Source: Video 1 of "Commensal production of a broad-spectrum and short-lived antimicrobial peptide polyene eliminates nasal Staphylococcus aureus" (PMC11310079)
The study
The authors study epifadin, an antimicrobial compound made by the nasal isolate Staphylococcus epidermidis IVK83. They examine its biosynthesis, structure, stability and effects on other microbes, including Staphylococcus aureus.

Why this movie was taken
It is part of the work on how epifadin acts. S. aureus USA300 JE2 cells, pre-stained with FM4-64, were placed on an agarose pad (dilute TSB medium in PBS) on which DMSO extract from the epifadin producer had been spotted and left to dry; cells near the spot were filmed. A companion movie uses extract from a non-producing mutant (ΔefiTP). Red: FM4-64, a membrane dye. Green: Sytox Green, visible only in cells whose membrane barrier has failed. Both dyes are in the agarose. Panels, judged from the colours: red (left), green (middle), overlay with bright-field (right). 30 °C, one frame every 5 min; the printed clock (h:min:s) runs from 0 to 1 h 35 min. Imaging began 15 min after the cells were spotted, so the clock zero is probably not first contact. Scale bar probably 5 µm (value given for the matching still figure).

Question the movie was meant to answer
Does the extract affect the membrane integrity and growth of S. aureus cells, and if so, when?

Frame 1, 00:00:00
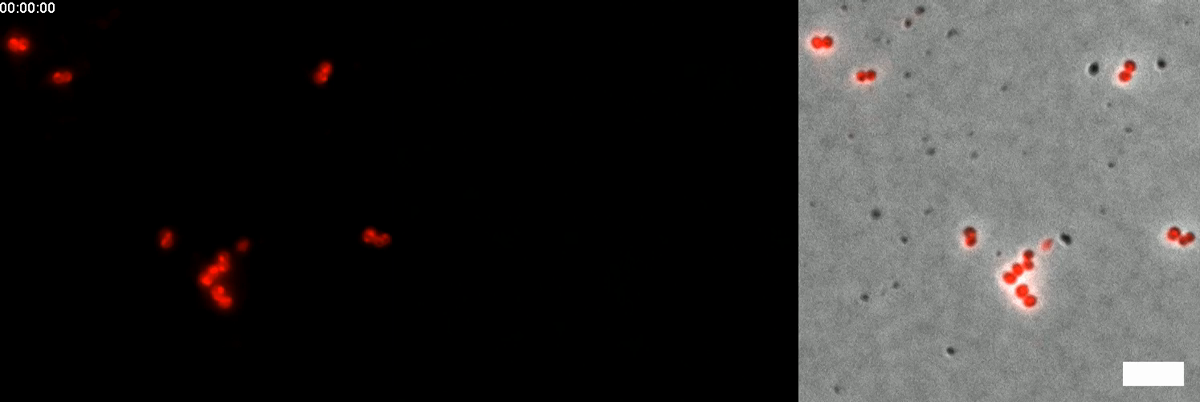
The subjects are *S. aureus* cocci, each bounded by one cytoplasmic membrane inside a thick peptidoglycan wall. The membrane keeps ions and metabolites in, holds the proton gradient that helps power the cell, and carries the machinery that builds wall and septum. Staphylococci divide across successive, differently oriented planes and daughters often stay attached, which explains the pairs and the small cluster here. Fed and unharmed at 30 °C, such cells would be expected to divide within the filming period.

The experiment asks whether epifadin-containing extract, diffusing from the dried spot, breaches that membrane and stops growth. FM4-64 inserts into membrane lipid; Sytox Green lights up on nucleic acid, but only once it can cross a failed barrier. The extract is crude, so blaming epifadin needs the ΔefiTP comparison.

At clock zero, after up to about 15 min on the pad, the cells carry FM4-64 and none shows Sytox signal, so no breach large enough to admit the dye is detectable. Smaller ion leaks or lost membrane potential would go unseen. Most cells are dense and round, but one beside the cluster is pale and weakly stained; it may already have lost contents or simply lie out of focus. Growth cannot be judged yet.

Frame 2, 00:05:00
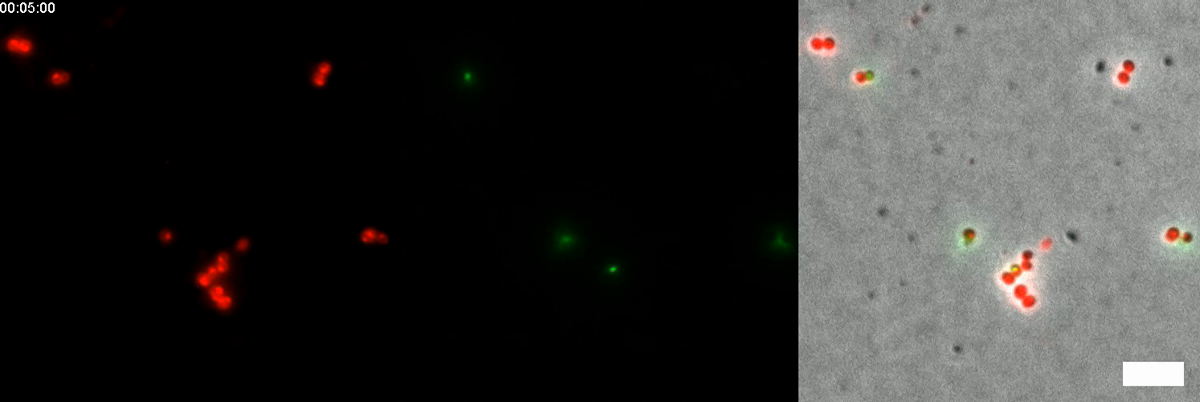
Membrane failure has begun, and it strikes cell by cell. Within five minutes Sytox has reached nucleic acid at four sites: one cell in the cluster and one in each of three nearby groups. In the affected upper-left pair one sister is Sytox-positive and has lost about half of its FM4-64, while its attached sister keeps its stain and excludes Sytox. Their barriers therefore fail separately, perhaps reflecting differences in division stage or local dose.

Two cells go beyond permeabilisation. In the right-hand group of three, the middle coccus was dense and stained at clock zero; now only a Sytox haze lies between its two dense neighbours. In the pair beside the cluster, the lower coccus likewise loses its dense outline and most of its FM4-64. Both have probably lysed or emptied, with breach and collapse inside a single interval. The haze does not show how far DNA has spread, because out-of-focus Sytox light would look similar. The compact signals elsewhere suggest DNA still held within the wall.

The pale cell still lacks Sytox signal, so it is either intact or already emptied of DNA. No growth is evident.

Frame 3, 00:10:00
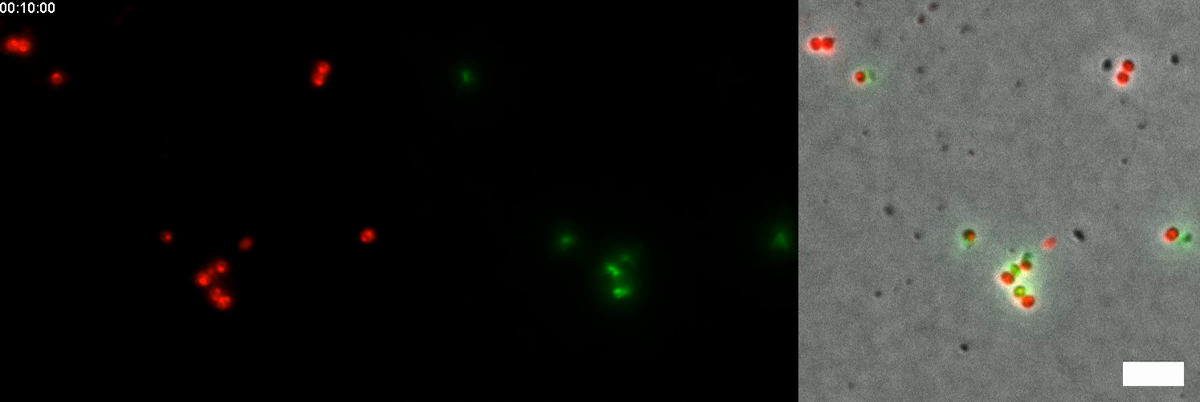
Membrane failure is spreading, still one coccus at a time: two more cells in the cluster now admit Sytox, and the outer coccus of the right-hand group has failed, while the two uppermost pairs remain closed to the dye. If the cluster is read as three pairs, each has one Sytox-positive member beside one that keeps FM4-64 and excludes the dye. Sisters lie about a micrometre apart, so a difference in dose, suggested earlier, is a weak explanation. Probably each cell reaches its breaking point separately, depending on its wall, septum or membrane state, or partly by chance.

Permeabilisation and membrane collapse look like separable steps in some cells. The cluster cell with a small Sytox focus at 5 minutes now has broader signal and little FM4-64, and the newly breached lower cell still carries both dyes. In others everything happens within one interval: the top cluster cell and the outer right-hand coccus, both dense and stained at 5 minutes, are now pale and unstained. Neighbours stay bright, so bleaching alone cannot explain this; membrane breakdown or release probably follows the breach. The pale cell still excludes Sytox, and no growth is evident.

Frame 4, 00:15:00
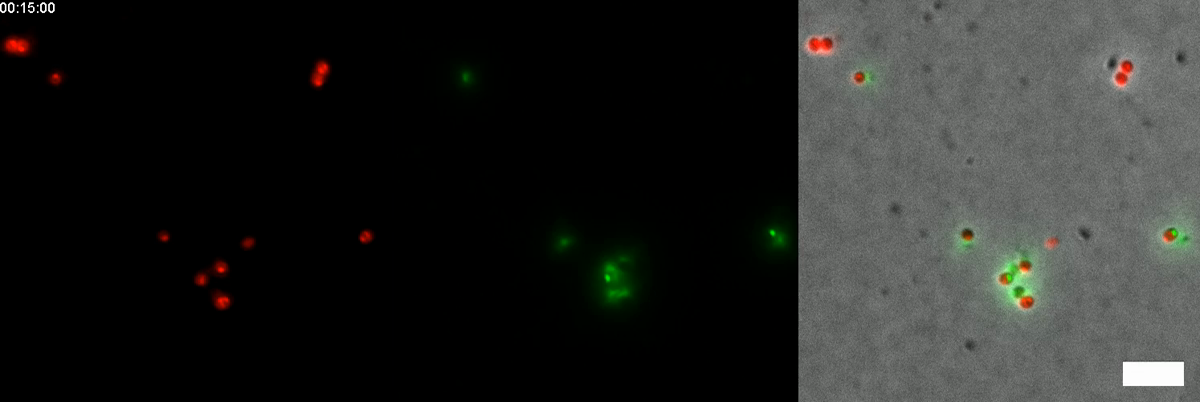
Failure now reaches two survivors, and in each the dye first lights up one side. In the cluster's left cell and the large right-hand cell, Sytox forms a compact off-centre focus about half as wide as the coccus. FM4-64 dims in both but still spans the cell, since its image sits about 0.3 µm off the bright-field in intact cells too. In the left cell a brighter FM4-64 band crosses the middle beside the focus and may be a septum. A sealed septum would keep the dye on one side, and *S. aureus* on agarose pads spends about 29% of its cycle with a complete septum before splitting (PMC4557339). The unit that fails could then be the compartment, smaller than the visible coccus. However, a cluster cell also began with a compact focus at 5 minutes, so early labelling of one nucleoid would look alike. Only the left cell's focus lies toward its failed sister, so influence from a dead neighbour has little support.

The lower cluster cell that carried both dyes at 10 minutes has now lost its FM4-64 while staying dense, and its Sytox signal is weaker and more diffuse. This supports breach first, then membrane loss and probably DNA leakage. The two uppermost pairs and the pale cell still exclude Sytox, and no cell has visibly grown.

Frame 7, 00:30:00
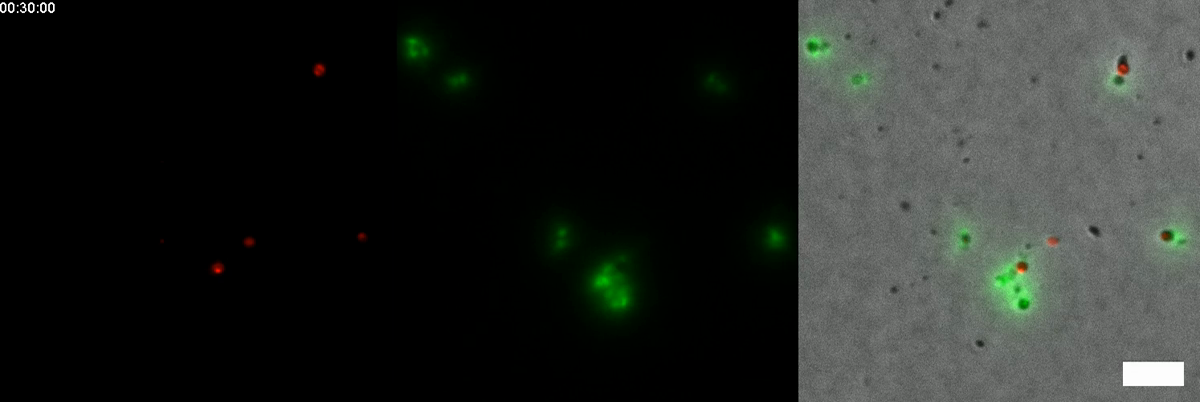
Membrane failure now reaches nearly every coccus, including those that had excluded Sytox for longest. Both sisters of the far upper-left pair admit the dye by 20 minutes and have almost no FM4-64 by 25, so sisters can fail nearly together. The lowest cluster coccus gains a Sytox focus at 25 minutes while still stained, then loses FM4-64 by 30. In three others, breach and nearly complete stain loss fall within one five-minute step, so delay to breach varies far more than the collapse that usually follows. Growing damage crossing a threshold would explain this, as would continued extract delivery.

Sytox fills the left cluster cell by 20 minutes and its FM4-64 is nearly gone. The right-hand cell instead keeps FM4-64 only on the side away from Sytox by 25 minutes, fading but present at 30. That lasting asymmetry favours a completed septum there. Several breached cocci stay dense, so they have not yet emptied. One cluster cell, one upper-right sister and the pale cell keep FM4-64 without clear Sytox, although the upper-right sister has dimmed to about 60% of its earlier peak or less. Bleaching or slow membrane loss before the breach could explain that. No cell has visibly grown.

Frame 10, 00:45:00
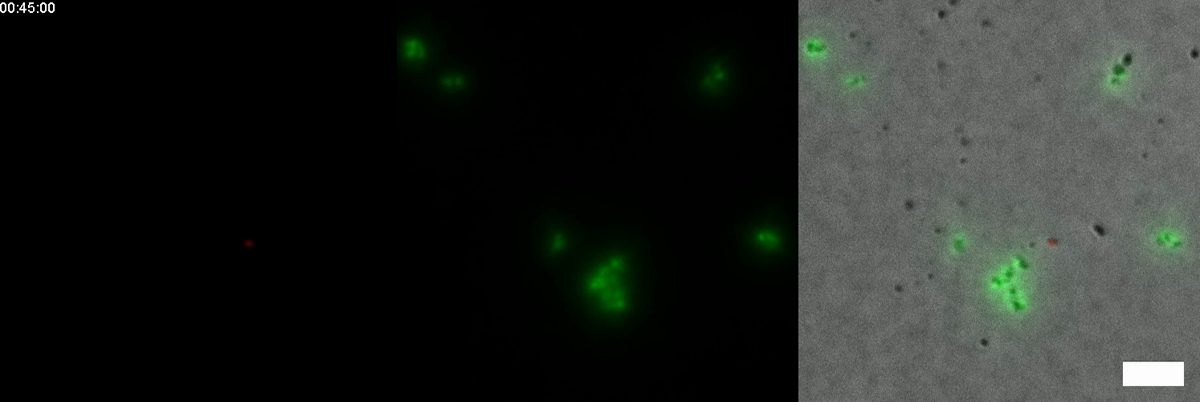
The last dense cocci lose their barrier, so every clearly recognisable *S. aureus* cell in view has admitted Sytox, with no visible growth or division beforehand. The cluster's holdout admits the dye and loses FM4-64 by 35 minutes. The upper-right sister shows a compact Sytox focus with fading FM4-64 at 40, then diffuse Sytox, no membrane stain and a paler body at 45, the same sequence as several earlier cells. The right-hand cell's stained half fails by 40, at least 20 minutes after Sytox first entered the other side, which strengthens the case for a sealing septum and shows that a dead neighbour does not promptly kill.

Loss of density often comes last: the holdout is still dark at 35 minutes but paler and irregular by 40, and the lowest cluster coccus and the far upper-left pair's left sister, dense at 30, have paled by 35 and 40. Cytoplasm is probably leaking out. The pale cell only dims without Sytox, and since clock zero it has slid more than a micrometre away from the cluster, as loose specks move past the cocci while the cocci hold their formation. It is more like debris or an emptied envelope slowly bleaching than a survivor.

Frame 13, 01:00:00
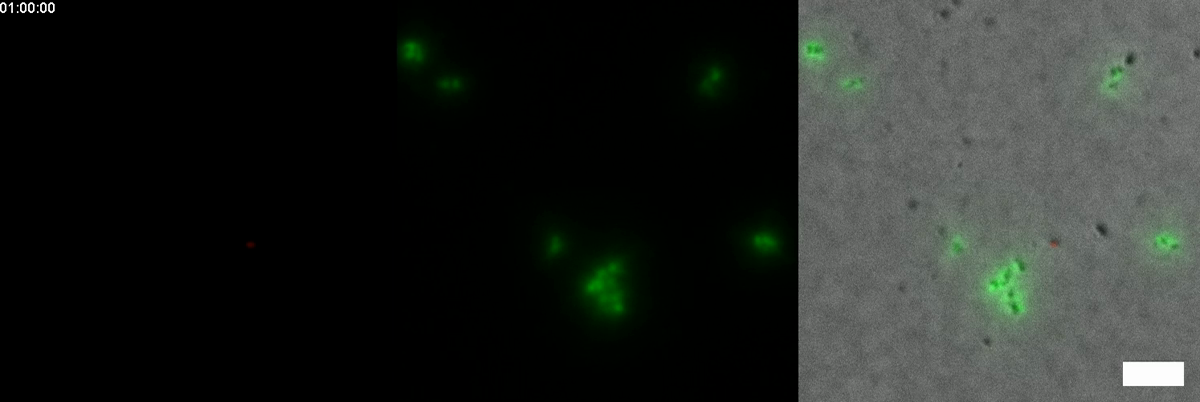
The *S. aureus* population is now past the killing phase, and what remains is slow decay of dead cells. The one clear event is in the upper-right sister that Sytox entered by 40 minutes: already paler at 45, it keeps losing density and is a faint, irregular remnant by 55. Unstained debris beside it stays dark until then, so defocus does not explain the loss, although a focus shift does blur the 60-minute frame. This last cell completes the earlier sequence of Sytox entry, FM4-64 loss, then loss of density, probably as cytoplasm leaks out.

Elsewhere Sytox stays roughly steady and the clusters keep their layout. Much of the DNA therefore remains in place, probably held by wall remnants, though the agarose would also limit spreading. The only FM4-64 left is on a tiny Sytox-negative body near the cluster, more likely debris or a membrane fragment than a survivor. No regrowth is visible.

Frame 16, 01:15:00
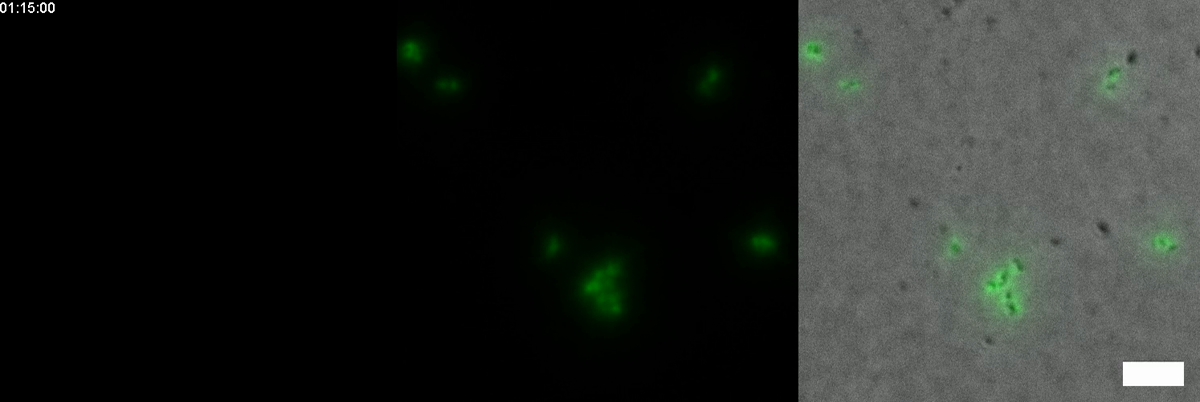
The *S. aureus* cells remain dead, and this interval shows only slow fading. No remnant regains FM4-64, density or size. That is about 90 minutes after spotting. In the companion film on epifadin-free extract, several cells divide between about 35 and 70 minutes on that film's clock, so some healthy cells would have divided by now.

The last FM4-64, on the tiny body beside the cluster, weakens by 65 minutes and is gone by 70. The body stays dark and never admits Sytox. The cocci instead gained Sytox before or as they lost stain, then paled, so this body is probably DNA-free debris losing dye or bleaching, not a late death.

FM4-64 is also in the agarose, and cells in the companion film gain stain with time, so intact membrane could be expected to restain. The unstained remnants therefore suggest little organised membrane is left. Sytox falls by about a fifth in every group together without changing its layout. Such shared fading fits bleaching or a small focus drift better than DNA loss cell by cell, though slow nuclease digestion could contribute.

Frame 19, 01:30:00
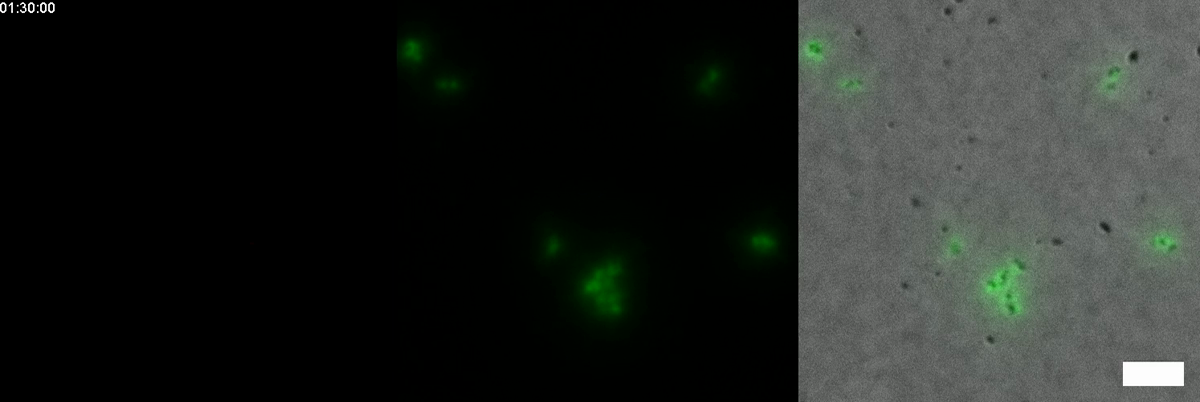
The *S. aureus* cells show no biological change: about 105 minutes after spotting, no remnant regains FM4-64 or density, and none enlarges or divides. With no recovery for some 50 minutes after the last breach, the damage looks lethal rather than a transient leak, although a short film in dilute medium cannot replace a viability count. The small dark specks that sharpen at 90 minutes carry no Sytox and sharpen together, so they reflect refocusing rather than new cells or released fragments.

Sytox rises by about a tenth in every group by 85 minutes and then eases at 90. Such a shared swing points to focus rather than to DNA, and shows that not all of the previous dimming was lasting bleaching or digestion. Each group keeps its outline, so much of the DNA is still in place, probably trapped in wall remnants. A soft halo persists around every group without spreading, so much of it may be out-of-focus light, though agarose would slow long DNA too. Loss of cytoplasmic density remains the better evidence of leakage. On epifadin-free extract no cell visibly admits Sytox in nearly four hours, and cells divide, so the damage depends on epifadin production.

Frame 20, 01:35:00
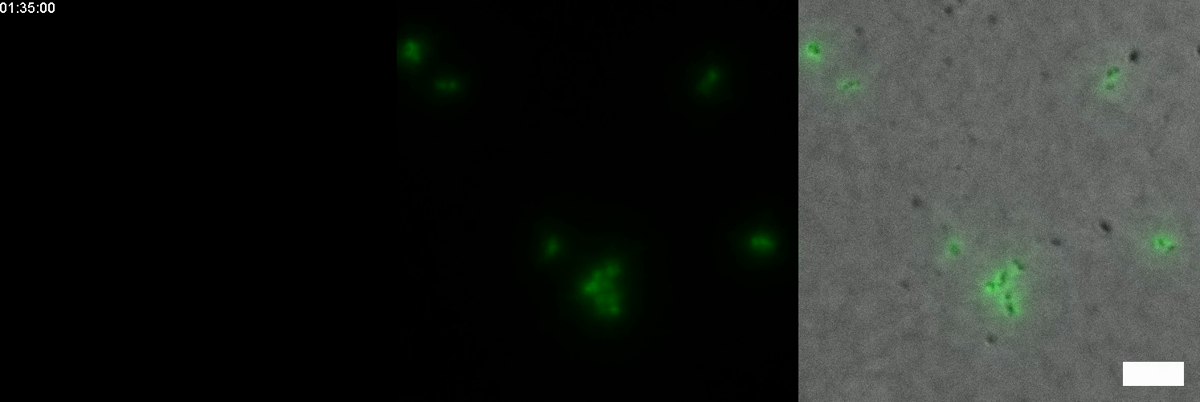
The *S. aureus* remnants do not change in this last interval: none regains FM4-64 or density, none grows, and Sytox keeps the same outline in every group. The paler unstained debris and a shared dip in Sytox of about a tenth reflect a slight focus shift.

Over the whole film, the membrane barrier fails cell by cell, from about 20 minutes after spotting (clock 5 minutes) to about 55 (clock 40 minutes). FM4-64 loss and then loss of density usually follow, sometimes all within five minutes, while DNA largely stays in place. Loss of both stain and density suggests broad envelope breakdown rather than a small, stable pore, but the film cannot separate direct attack on lipid from an earlier, invisible injury such as depolarisation, or from the cell's own autolysins acting after the breach.

The lack of growth is also less informative than it looks. On epifadin-free extract the first cells divide only at about 35 to 40 minutes on that film's clock, and here nearly every coccus was breached by 30, so arrest before permeabilisation remains untested.

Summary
Each *S. aureus* coccus depends on its cytoplasmic membrane to hold in its contents and maintain its gradients. On the extract pad, that barrier fails cell by cell. At clock zero, about 15 minutes after spotting, all recognisable cocci carry FM4-64 and exclude Sytox. By 5 minutes Sytox has reached DNA at four sites, and one coccus has already lost its density and stain completely. By 10 minutes several pairs hold one breached sister beside one intact sister, and by 30 minutes nearly every coccus is breached. The last ones fail by 40 minutes.

Many cells follow an order: Sytox enters, FM4-64 disappears, then density falls, probably as cytoplasm leaks out. In others all three fall within one five-minute step. Sytox keeps each group's outline to 95 minutes, so much DNA stays in place, probably held by wall remnants and agarose. No cell visibly grows, divides or recovers. One pale, FM4-64-stained body never admits Sytox, slides away from the cluster as loose specks do, and loses its stain by 70 minutes; it is probably debris or an emptied envelope.

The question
The movie largely answers the membrane part. No breach is detectable at 0 minutes, the first appear at 5, many by 10 to 30, and all recognisable cells are breached by 40. The 75- and 95-minute frames show no recovery, which suggests lethal damage but does not measure viability. In the companion film, on epifadin-free extract, no cell visibly admits Sytox in nearly four hours and the cells multiply, so the damage depends on epifadin production and not on the solvent or dyes. The extract is still crude, so purified compound would be the stricter test.

Growth is answered less well. None is visible here, but the first divisions on epifadin-free extract appear only at about 35 to 40 minutes on that film's clock, by which time nearly all cells here are breached. Arrest before permeabilisation cannot be separated from death. Ion leaks or depolarisation before Sytox entry would also be missed.

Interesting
First, two cocci at 15 minutes show Sytox on one side only. In one, FM4-64 then persists on the opposite side for at least 20 minutes after the dye entered, so a completed septum probably lets each daughter compartment fail separately. I am moderately confident for that cell; the other fills within five minutes and could simply be early labelling of one nucleoid. A fluorescent wall label with super-resolution imaging, or cytoplasmic GFP bleached in one half, could test whether the septum is sealed.

Second, attached sisters often fail minutes apart, although collapse after breach is usually quick. Cell state, such as division stage, may set the threshold. The asynchrony is clear, the cause a guess. Purified epifadin in microfluidics, with a division marker and a voltage dye, could test it and reveal earlier depolarisation.

Third, cells lose FM4-64 while DNA stays, and do not restain although the agarose contains dye and cells on epifadin-free extract gain stain with time. Some cells dim before Sytox enters. This may mean membrane breakdown, directly or through autolysins, rather than bleaching alone, though display scaling may differ between the films. I am fairly confident of the order in cells where the steps are resolved, less of the mechanism. Autolysin mutants, electron microscopy and restaining after the movie, with bleaching controls, would help.

